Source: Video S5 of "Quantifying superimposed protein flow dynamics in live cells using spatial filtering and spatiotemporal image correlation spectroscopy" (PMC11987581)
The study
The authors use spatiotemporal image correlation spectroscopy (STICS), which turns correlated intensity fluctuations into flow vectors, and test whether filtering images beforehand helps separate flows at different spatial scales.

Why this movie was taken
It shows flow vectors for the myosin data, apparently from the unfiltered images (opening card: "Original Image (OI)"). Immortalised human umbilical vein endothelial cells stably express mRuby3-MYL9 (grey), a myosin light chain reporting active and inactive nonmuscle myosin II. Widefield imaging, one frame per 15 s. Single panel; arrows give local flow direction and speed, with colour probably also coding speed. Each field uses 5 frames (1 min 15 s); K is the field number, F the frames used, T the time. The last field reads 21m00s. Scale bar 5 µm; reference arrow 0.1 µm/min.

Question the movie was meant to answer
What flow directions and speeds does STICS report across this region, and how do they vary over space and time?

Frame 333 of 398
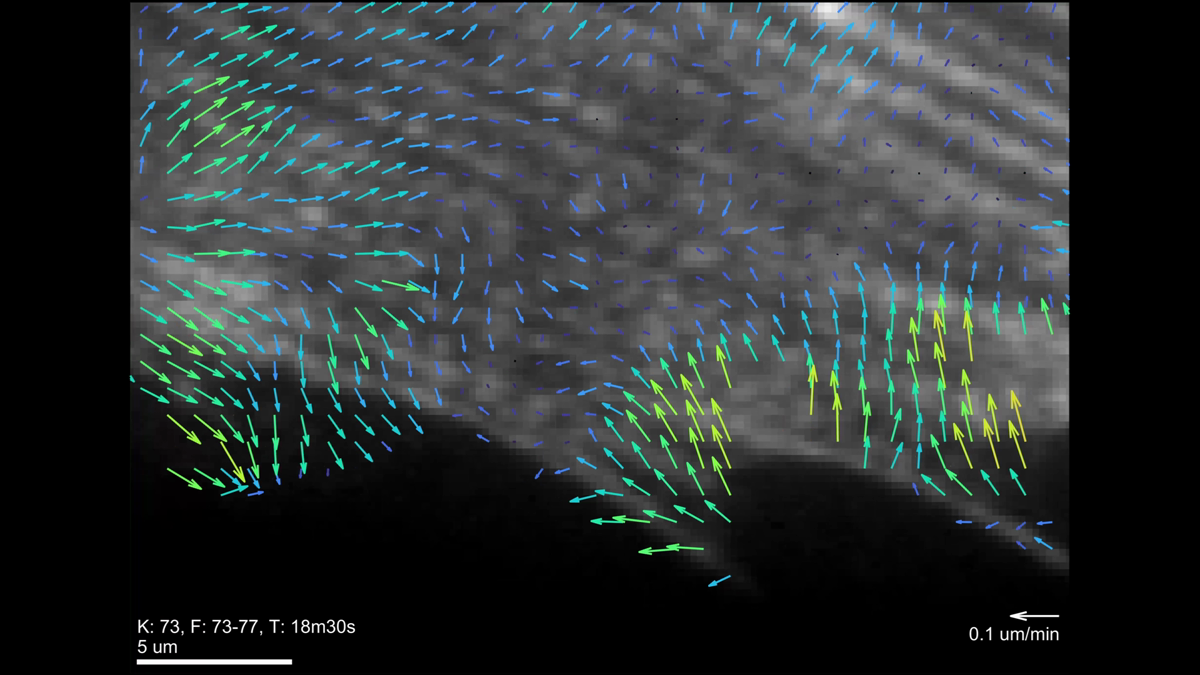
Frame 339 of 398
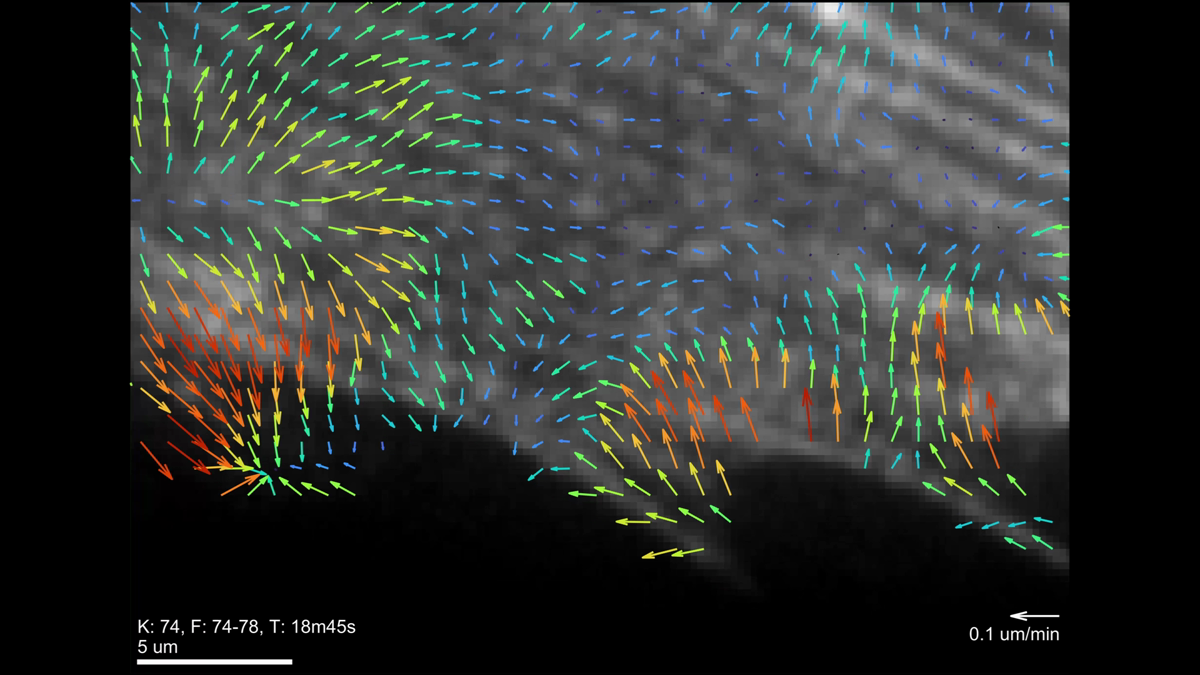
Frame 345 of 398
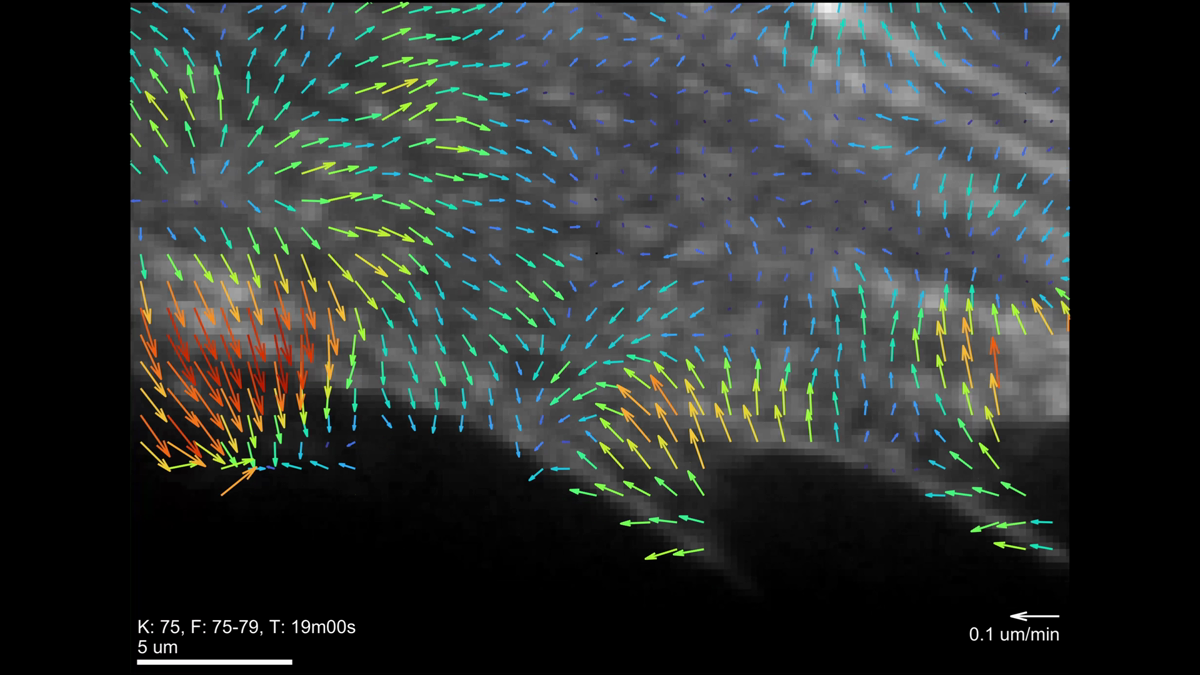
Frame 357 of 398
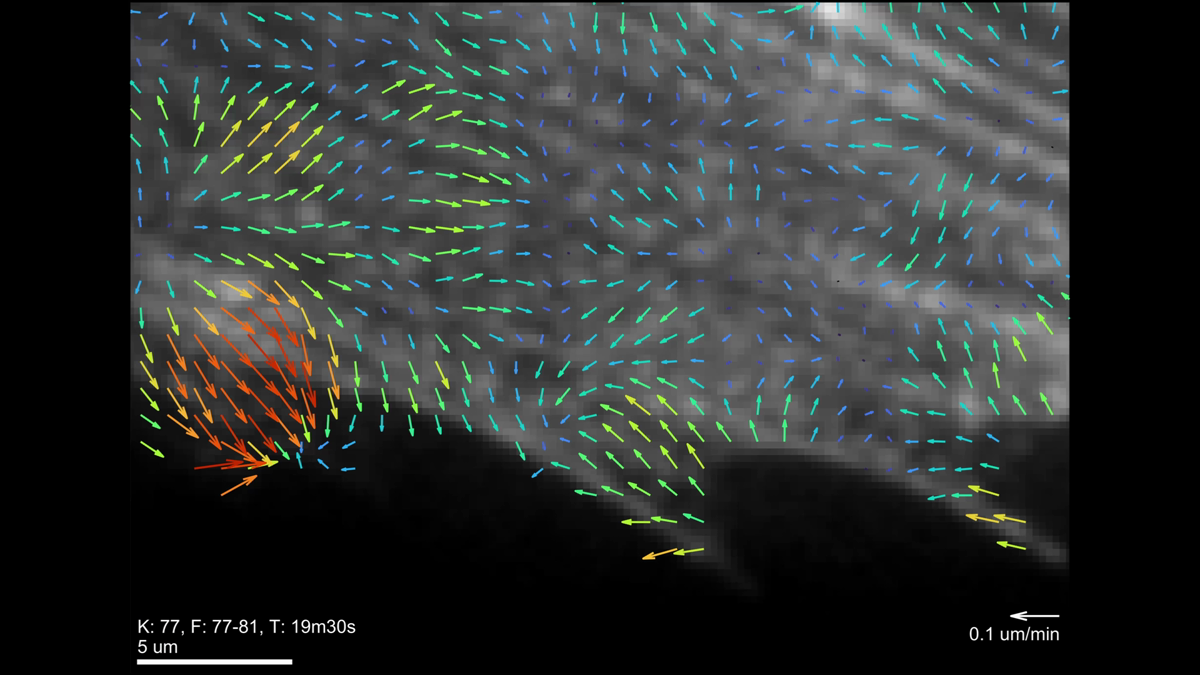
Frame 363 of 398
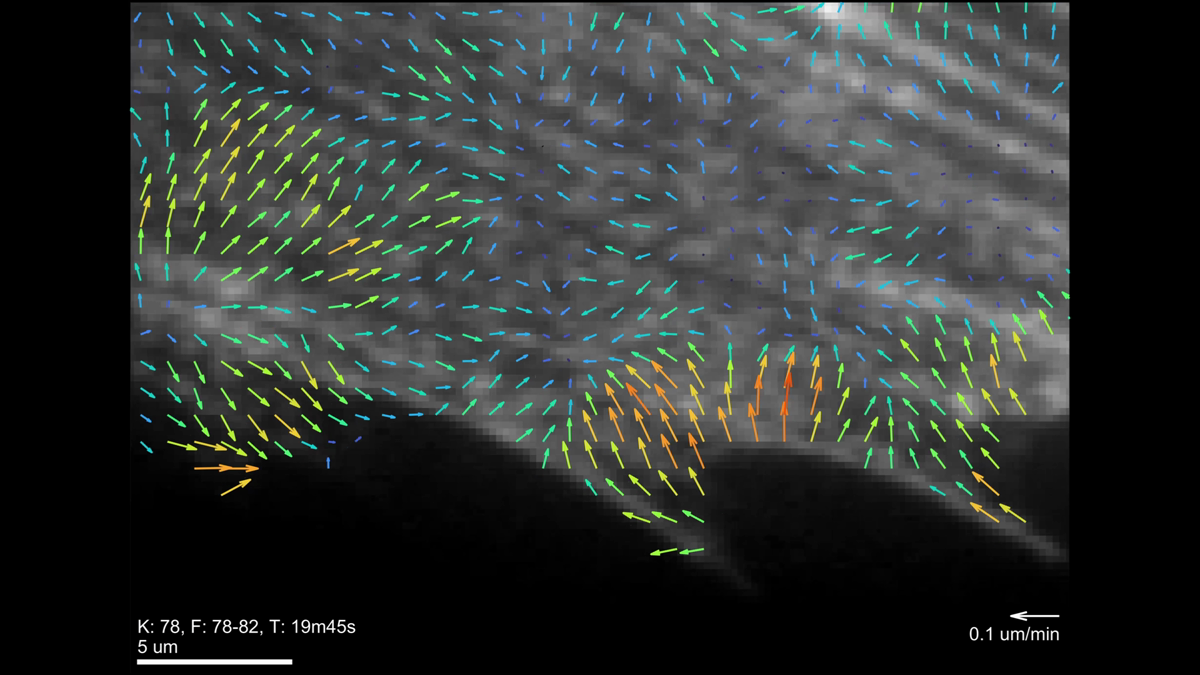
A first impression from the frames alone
Coherent STICS flow appears where brightness shifts, although the visible spots do not travel that way. Seen: vectors over the patch point outward at about 0.1 µm/min around 19m00s while its spots stay put or creep slightly inward, and the late stream toward the notch crosses speckles creeping another way. Both patterns point from fading toward brightening regions. Inference: uncorrected slow brightness change within a window can displace the correlation peak and create convincing false flow, including apparent divergence and convergence. This matters directly for using unfiltered images.

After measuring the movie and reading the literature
Flow arrows follow brightening, not moving myosin spots
At the edge of one endothelial cell the computed "flow" arrows point from fading towards brightening myosin signal while the myosin spots slide sideways along the edge instead, which the authors report themselves and is why they filter the images.

What failed comes first. For the late central stream my own STICS gives the wrong sign in 4 of 6 windows even on raw data, with or without registration, so simulation proves nothing there. My spot tracking there rests on 3 frame pairs after registration and does not show spots crossing the arrows. That half of the observation depends on the authors' filtered vectors alone.

The edge patch is firmer, though it is one patch in one cell. Between 18m30s and 19m30s the arrows average (0.046, 0.067) µm/min, right and outward. Spots in the same box move left, (-0.175±0.052, 0.021±0.032) after drift removal, 8 frame pairs. The apparent inward part seen before registration was drift. The authors' texture-filtered movies show almost no flow there.

Do arrows follow brightness? Median alignment with the direction of increasing brightness exceeds 0.5 in 12 of 13 windows in the patch and 10 of 13 in the middle at 5-px smoothing, and in 13 of 13 at 7 px. In the middle the alignment vanishes when brightness change is taken from other times; in the patch it only weakens, so geometry contributes.

Is in-place change enough? In the patch, frozen spots multiplied by measured slow brightness agree with the arrows in 5 of 6 windows and fail at K79. Texture motion with brightness frozen does worse in those five. In clean synthetic speckle, 10% per minute in-place change yields 0.05 µm/min with a 32-pixel region and nothing with 16, while true spot motion reads alike with both. The published patch speeds drop from 0.078 to 0.033 on halving the region, in the same sense.

"False flow" overstates it. Peak brightness travels along part of the inner edge at roughly 2.5 µm/min, one event and partly censored, so the authors' wave of myosin redistribution is plausible. The molecular cause is untested. At the notch edge spots do retract with the arrows, so not every unfiltered vector is a brightness effect.

The source paper says this outright: unfiltered vectors mostly reflect intensity fluctuations and mask spot displacement, and filtered vectors oppose them. Fig. 4 plots this same patch, Fig. 1 draws the two kinds of change, and Fig. 3B shows the speed shortfall without discussion in the passages read. The nearest other paper opened, PMC5062568, uses the same principle on podosomes. What remains is a small caution: arrow length depends on region size and brightening rate, so it should not be read as filament or wave speed. The finding is real in the patch and already in the source paper.

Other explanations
1. Outward displacement of myosin structures in the patch: about 5%. Against: spots go left, HM near zero. The registered y component (0.021±0.032) does not exclude a small outward creep.
2. Rightward spot motion in the late central stream: about 20%. For: registered track +0.041±0.035 from 3 pairs. Against: authors' HM16 mean (-0.007, -0.018).
3. A genuine travelling binding/assembly wave, the authors' reading: about 70%, and compatible with the best explanation. For: peak brightness moves along the inner band from about K69-70 (x=10 px) to K83 (x=46-52), roughly 2.5 µm/min, one event, censored at the last image; the far right end does not follow this order. Fig. 4D-F.
4. A thin protrusion or out-of-focus material below the edge contributing: about 25%; brightness there rises from 12.9 to 29.9.
5. Drift, focus or bleaching as the sole cause: about 5%. There is drift in the displayed images, but the gradient result survives registration.

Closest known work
PMC11987581 (source, opened): same cell, patch and conclusion; it calls the vectors valid non-contiguous flow, not an artefact. PMC5062568 (opened, passages): podosome clusters, intensity waves among fairly stable structures measured as STICS flow, with immobile filtering and ROI 16; different cell and protein. Left as new after both: only the quantitative caveat that arrow length depends on ROI size and rate of brightening rather than on wave speed. Title/abstract searches found nothing closer; prior methods papers outside this index were not checked.

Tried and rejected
Immobile (temporal-mean) subtraction: unstable fits, dropped. Window alignment: best with the displayed image as the middle of its window (median cosine 0.70 against 0.55-0.66). Registering the images to rescue the central-stream simulation: it did not, and it lowered whole-field agreement of my STICS in several windows. It also removed the apparent inward spot motion in the patch. Notch edge: all surrogates agree in direction, so it does not discriminate. My STICS halves imposed whole-image shifts because ROIs are not periodic.

